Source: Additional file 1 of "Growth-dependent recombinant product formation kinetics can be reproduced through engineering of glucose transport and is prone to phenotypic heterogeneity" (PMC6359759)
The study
The authors use Escherichia coli W3110 and six derivatives lacking different glucose transport genes, all carrying a plasmid (pV21) with GFP under the lacZ promoter, and measure growth, glucose uptake and GFP production in whole cultures and in single cells.

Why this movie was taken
It follows individual cells of strain WG (W3110 with ptsG deleted) and their descendants in real time. Cells are trapped in a single focal plane in a CellASIC ONIX B04A microfluidic chamber at 37 °C, under continuous flow of medium; the paper's M9 glucose medium contains the inducer IPTG (0.1 mM). Single panel, 100x oil objective: greyscale shows the cells, green is GFP fluorescence. The square and rectangular features are not named in the paper. The methods give 30 min between images, but this fits poorly with 70 frames and a figure described at 120 min, so the interval is uncertain. No clock or scale bar is visible in the first and last frames.

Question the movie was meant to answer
How do growth, division, cell shape and GFP level compare between individual cells and their descendants over time?

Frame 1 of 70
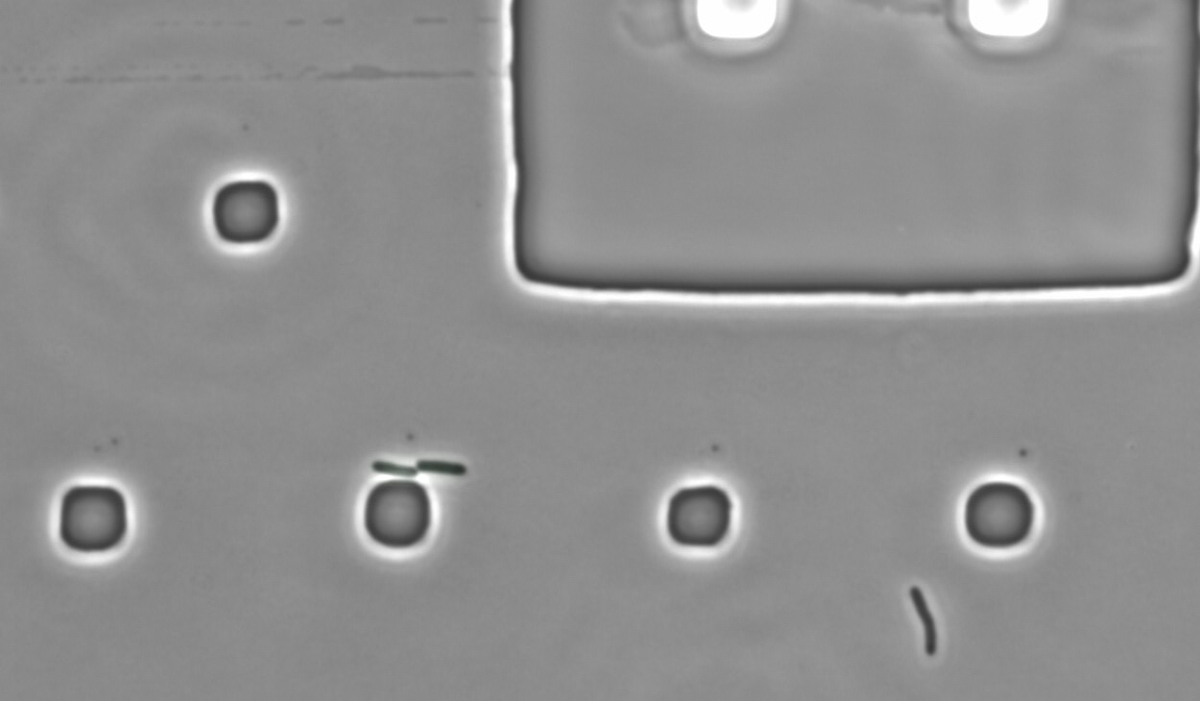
These are *E. coli* rods that have lost PtsG, the membrane component of the phosphotransferase system (PTS) that normally imports most of their glucose and phosphorylates it on entry. In other work, cells without PtsG still take up glucose more slowly, through the mannose PTS (ManXYZ) and the galactose transporters GalP and Mgl, with glucokinase phosphorylating the sugar that arrives free. Slower PTS flux also tends to leave EIIA-Glc phosphorylated, which raises cAMP, and cAMP-CRP activates the lac promoter. IPTG releases LacI from the same promoter, so plasmid GFP reports induction, catabolite control and plasmid copy number together. The movie can test whether sister lineages sharing one genome and one flowing medium also share growth rate, shape and GFP level.

The chamber now holds only a few founders, so nutrient competition and crowding should be minimal. Two rods lie nearly end to end beside one support, probably sisters from a recent division. A third lies alone and bends near its middle, which could mark a forming septum or two daughters still joined, though one frame cannot settle it. GFP is at most faint in the pair and not evident in the lone cell, so the reporter has accumulated little, or sits below what this display shows.

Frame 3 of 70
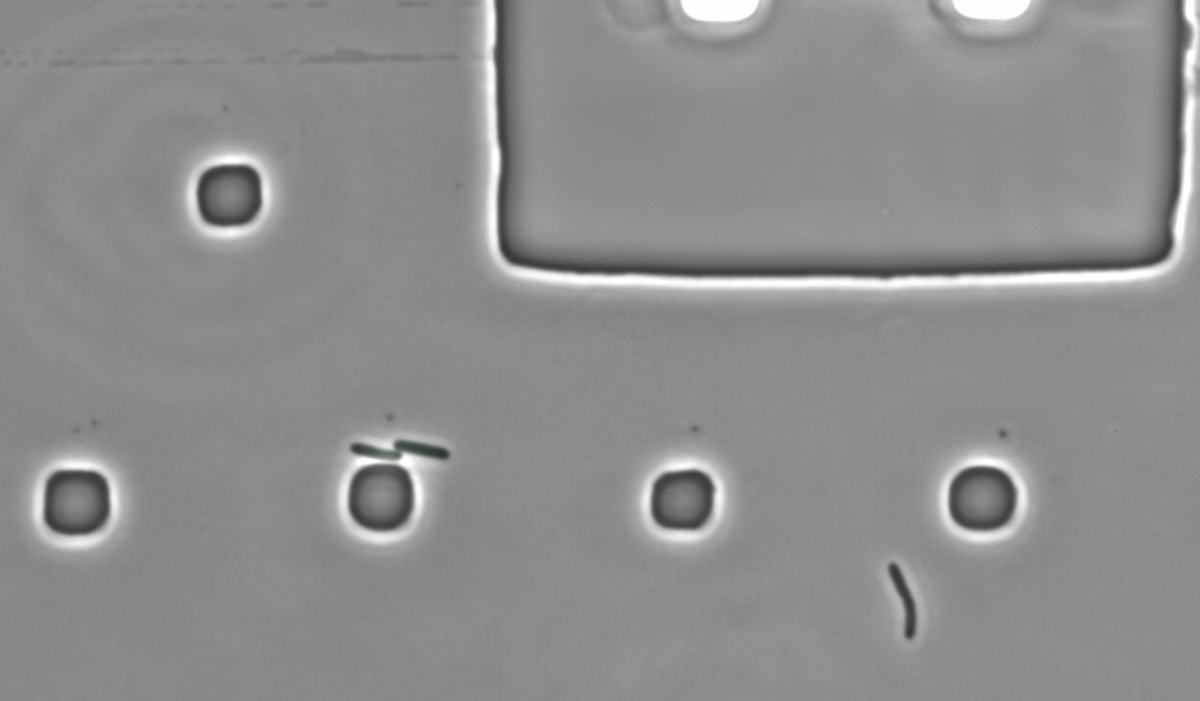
All three founders are elongating, so losing PtsG has not stopped growth: each rod gains about an eighth to a sixth of its length in two frames, with no new division. They are probably inserting new peptidoglycan along their side walls, as *E. coli* does in other work under MreB guidance, while the old poles stay inert. Similar gains in the pair and the lone cell suggest similar early growth rates, though lengths this short are only roughly measurable. If that pace held, a length doubling would take about 9 to 12 frames, which would favour an interval of minutes over 30 min.

The paired rods now overlap at their facing poles. Elongation probably pushes those poles against each other until they slip sideways, an early step toward side-by-side packing. The lone rod keeps its bend while lengthening and shows no clear constriction, so a septum remains unproven. GFP stays faint in the pair and undetected in the lone rod, a possible cell-to-cell difference already present before crowding.

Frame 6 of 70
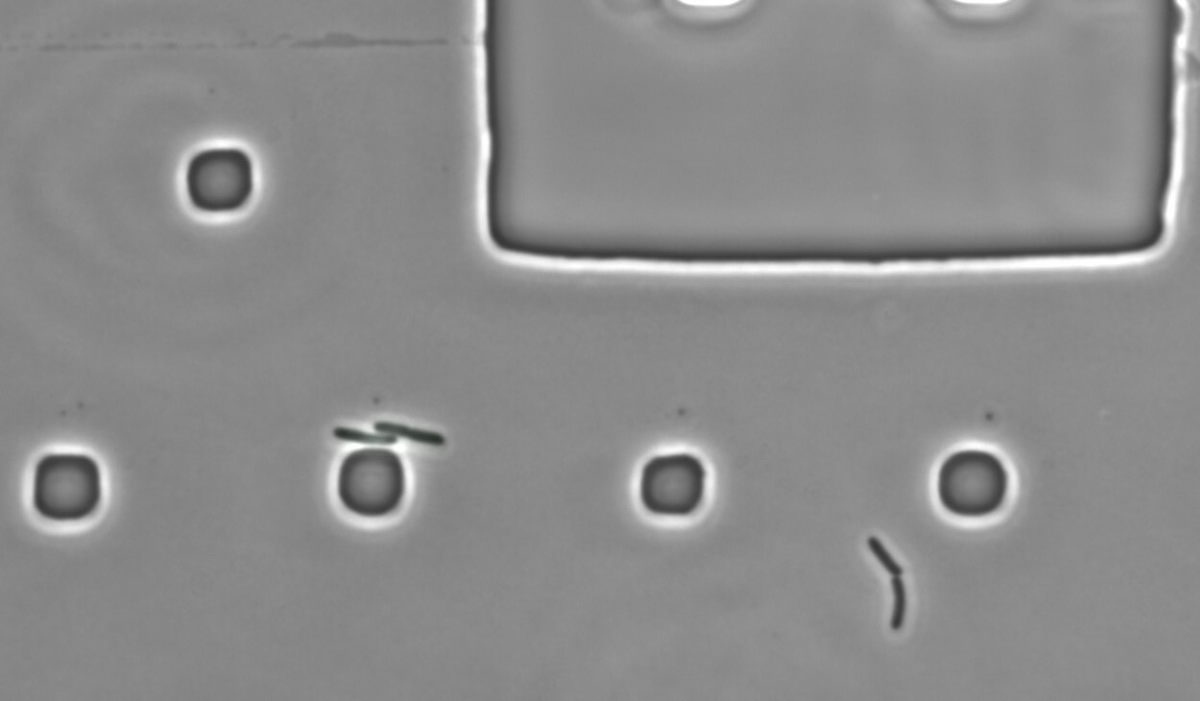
The lone founder has divided: a notch appears at its bend at frame 4, deepens within a frame or two, and leaves two daughters hinged at a sharper angle. This settles the earlier doubt, since the bend lay at the division site. In other work, FtsZ guides FtsI and its partners to build the septum, and amidases then split the shared wall. That wall was probably partly built before the notch became visible. The daughters are only roughly equal in length, and both still lack detectable GFP, so they begin with the mother's low reporter level.

The paired rods have not divided but are each about a quarter longer, and their facing ends slide further past each other, supporting the idea that growth pushes them into side-by-side packing. The lone lineage gained the same fraction, so GFP-faint and GFP-undetected founders still elongate at matching rates, with a doubling near nine frames. The pair's GFP remains faint.

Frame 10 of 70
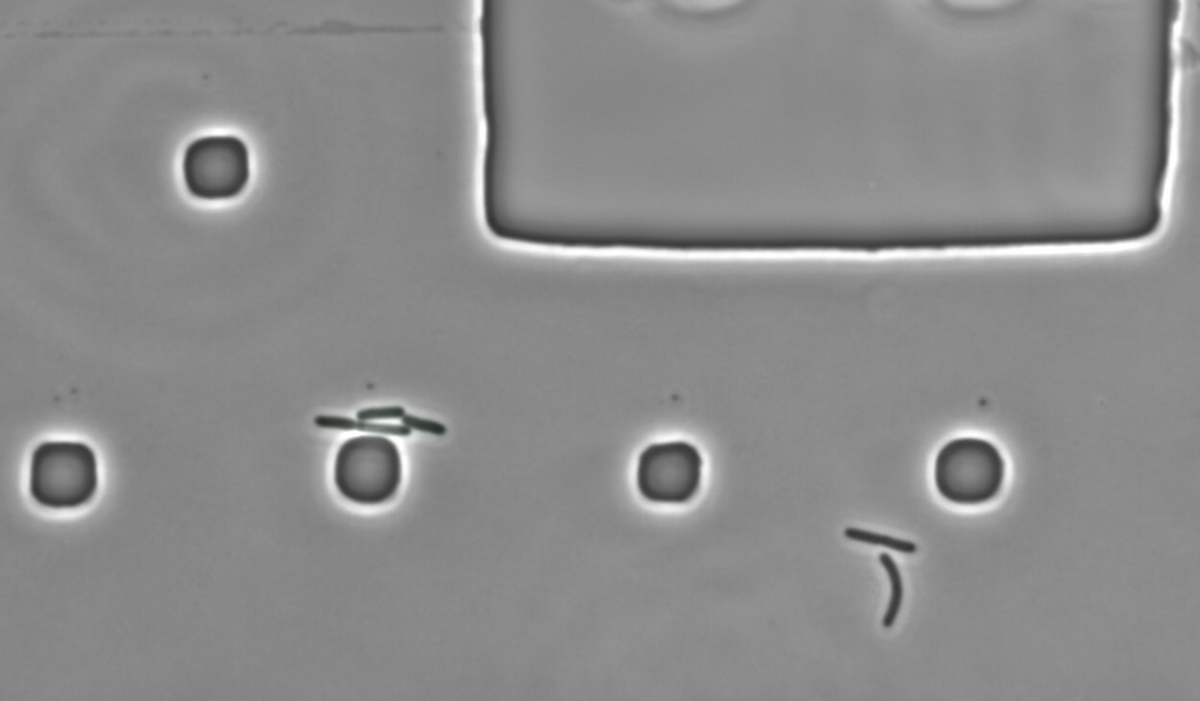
Growth has quickened, and the paired founders are now dividing too. The rod away from the support splits near its middle at about frame 7, and its inner daughter tilts up and slides alongside the neighbouring rod. That neighbour keeps elongating and splits at about frame 10, although halos from the support blur the septum. Slightly staggered divisions are expected even between sisters, since birth size and the timing of replication and septation vary.

The lone founder's daughters and the neighbour rod have each lengthened by about half in four frames, a doubling near seven frames. The split rod's pair gained only about a quarter to a third, the first sign that these relatives' growth rates are parting. The upper daughter of the lone founder swings until its sister's end meets its flank, so their poles are no longer joined. Growth pressing through the hinge, perhaps with flow, probably drove this. The lower daughter stays curved, possibly from uneven wall insertion or surface friction. GFP remains faint near the support and undetected in the other lineage, so rapid growth is not yet accompanied by visible reporter accumulation.

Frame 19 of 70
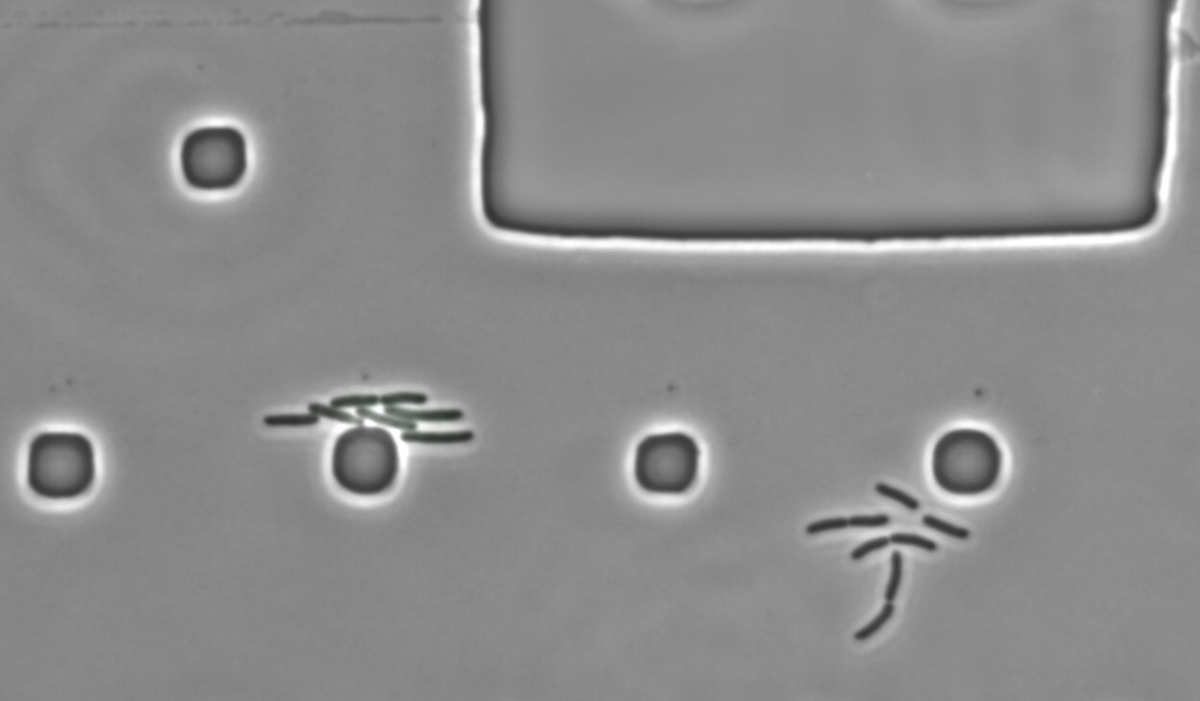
The lone founder's descendants have completed two more rounds of division and now number eight. The upper daughter splits by frame 11 and its curved sister by frame 13. All four granddaughters then elongate and divide between about frames 17 and 19. Six to seven frames per cycle and a total length up about 2.4-fold since frame 10 agree with a seven-frame doubling. Near-synchrony suggests these close relatives still share similar growth rates and division sizes. In other work, *E. coli* adds a roughly constant length per cycle, which limits size drift; the similar newborn lengths here fit that.

The lineage by the support has grown from four cells to about seven: the neighbour rod has given four, the earlier-splitting rod only three so far. Its cells stay in elongated, staggered rows, probably because the support and neighbours limit rotation, whereas the freer lineage's daughters swing apart and fan out. GFP is now becoming uneven inside the support lineage. Its outermost branch, from the neighbour rod's outer daughter, fades toward the detection limit over its divisions, while cells toward the opposite end stay faintly positive. Dilution outpacing synthesis would do this; glow from adjacent cells makes the exact levels uncertain.

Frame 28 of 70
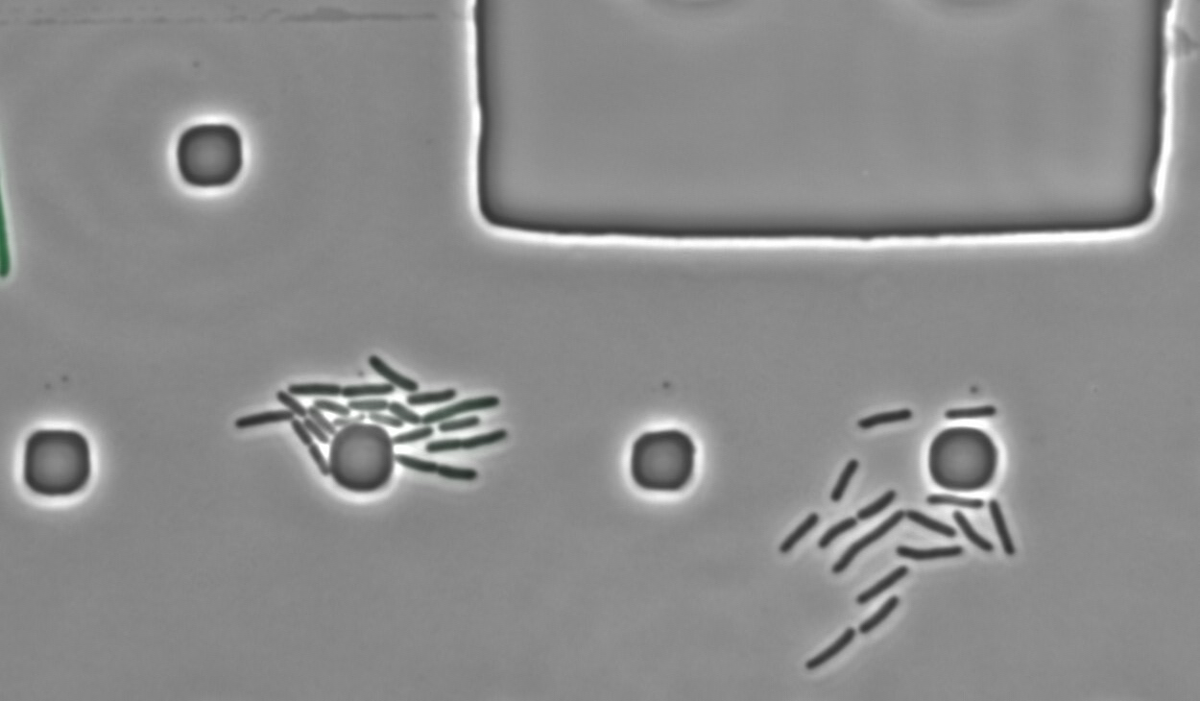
The free lineage completes another division round, going from eight cells to about fifteen between frames 23 and 27. A cycle of six to eight frames and a length doubling of about eight show only slight slowing. One cell remains undivided at well over newborn length, so timing is drifting apart among relatives, probably through variation in septum assembly or birth size. One elongated cell pivots beside the support and divides, and its daughters then separate abruptly, probably carried by flow or swimming.

The support lineage grows from about seven cells to about twenty and spills around its support as growth pushes cells outward. Its outer branch, still faintly positive at frame 19, drops below detection by about frames 22–25, while its cousins at the opposite end keep their GFP or brighten slightly. Undetectable GFP can therefore arise by dilution within a positive family, through plasmid loss or through a drop in expression.

A strongly GFP-positive rod, more than twice normal length, appears at the field edge at frame 25 and, probably the same cell, lies along another edge at frames 27–28. It is an incomer, not a descendant of the tracked founders. It shows the display can reveal high GFP, so the tracked cells really are comparatively dim. It has probably kept growing while division failed, retaining GFP, but expression burden causing this is only a guess.

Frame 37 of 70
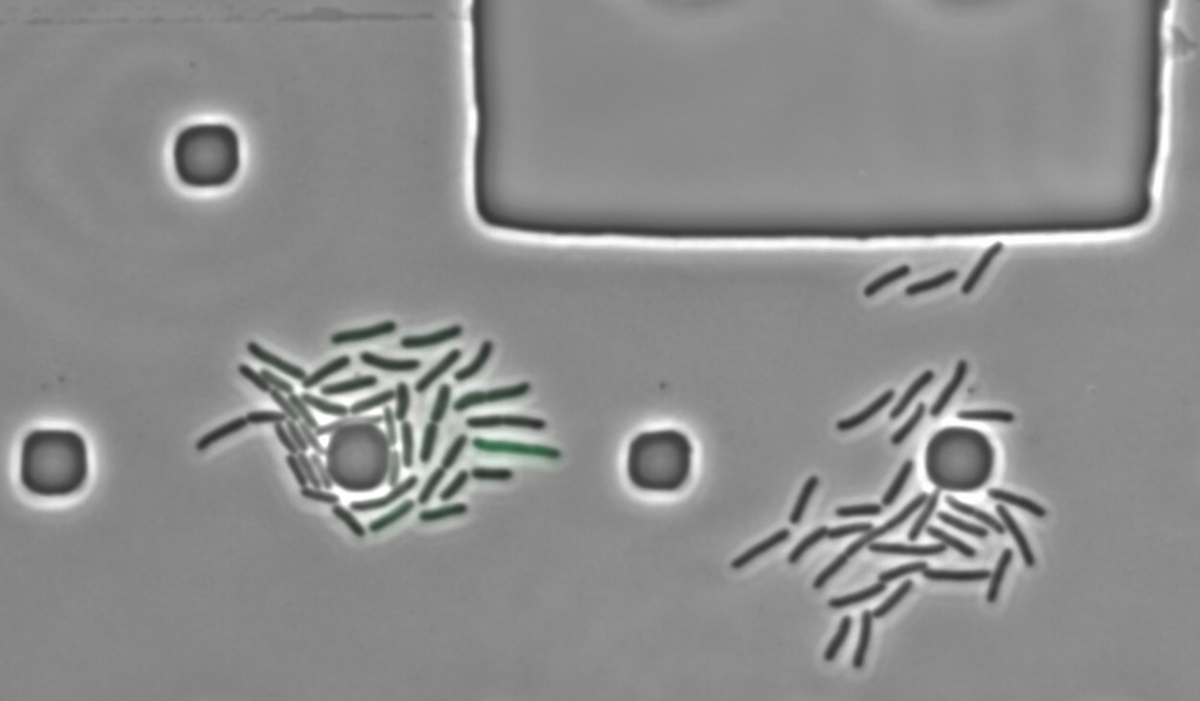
The support lineage is diversifying in GFP as it doubles again, to roughly forty cells. One rod at its outer edge, short and dim at frame 31, lengthens by about half without dividing and becomes the lineage's brightest cell by frame 37. Its GFP synthesis must therefore be outpacing dilution: concentration in the display rises about threefold while the cell enlarges. This rod descends, four divisions on, from the same founder whose other branch has faded below detection on the opposite flank, so one mother has produced both extremes. A close neighbour also stays much dimmer, so shared medium alone does not set expression. Plasmid copy number or LacY-driven positive feedback on IPTG uptake could explain this, but neither is visible. Slower division may also go with high GFP, although one cell cannot show which causes which.

The free lineage also roughly doubles, still without detectable GFP. Plasmid loss or failed induction are both possible. Its loosely held cells are partly washed away: the outermost pair is displaced around frame 35. Three rods appear beside the large block at frame 34, either drifters from this lineage or incomers. Counts now underestimate growth.

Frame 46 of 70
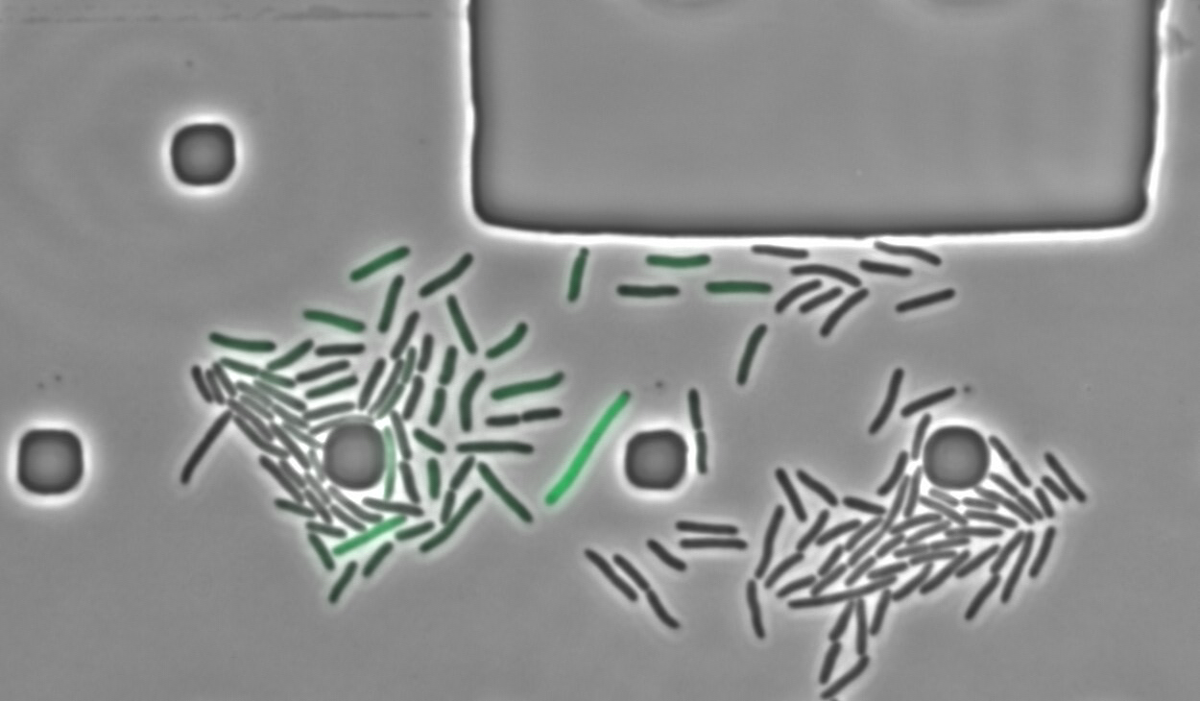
The brightest cell of the support lineage keeps making GFP but elongates slowly and does not divide. It becomes about half again as long over nine frames, a doubling near 13 to 14 frames. Its dim neighbour meanwhile divides by frame 38, and that cell's daughters appear to divide again by about frames 45–46, one of them after being carried to the middle support. A second rod at the lineage's lower edge follows a course like the brightest cell's, brightening as it lengthens by about half without dividing. This strengthens the link between high GFP, slow growth and delayed division. Expression could burden the cell by occupying ribosomes and energy, or slow growth could come first and reduce dilution. Because both cells brighten while enlarging, synthesis must also be outpacing their growth.

Most dimmer relatives keep dividing, and the free lineage still lacks detectable GFP. GFP-positive and dim rods now mix along the large block. The positive ones appear there abruptly from frame 41, probably carried by flow from the support lineage or elsewhere, so position no longer reliably shows ancestry.

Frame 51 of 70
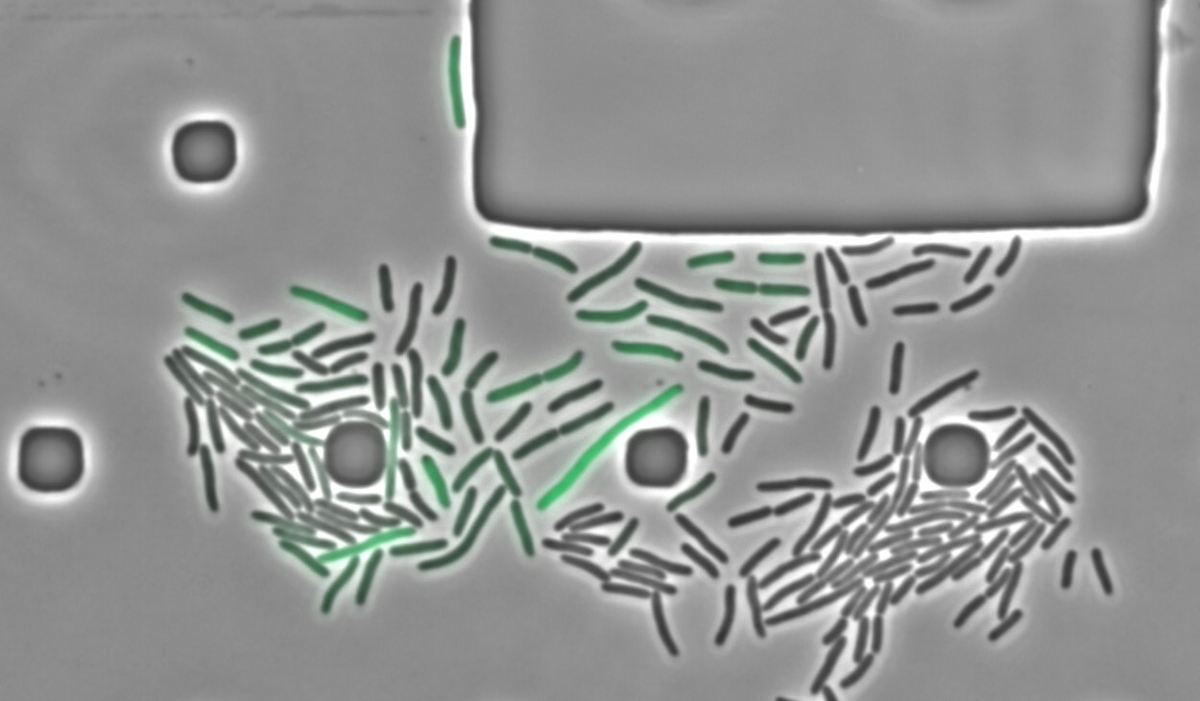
The brightest cell of the support lineage has its growth uncoupled from division. It lengthens by roughly 40% in five frames, bowing as it reaches the middle support, but no septum appears. That is a doubling near 11 frames, against roughly 8 for dim and undetected rods at this stage, so elongation is modestly slowed while division fails altogether. GFP stays high, so synthesis is at least roughly matching the added volume. The bright rod at the lineage's lower edge gains about a quarter, also undivided. Expression burden or an SOS-type division block could explain this; neither is visible.

Moderate GFP does not prevent division. A moderately GFP-positive rod facing the bright cell splits by frame 51, and positive rods beneath the block split around frames 49–50, so any link with delayed division probably applies mainly to extreme expressers.

The free lineage keeps filling in and spilling outward without detectable GFP. Two positive rods leave the support lineage's edge after frame 50, while one appears beside the block, probably carried there by flow.

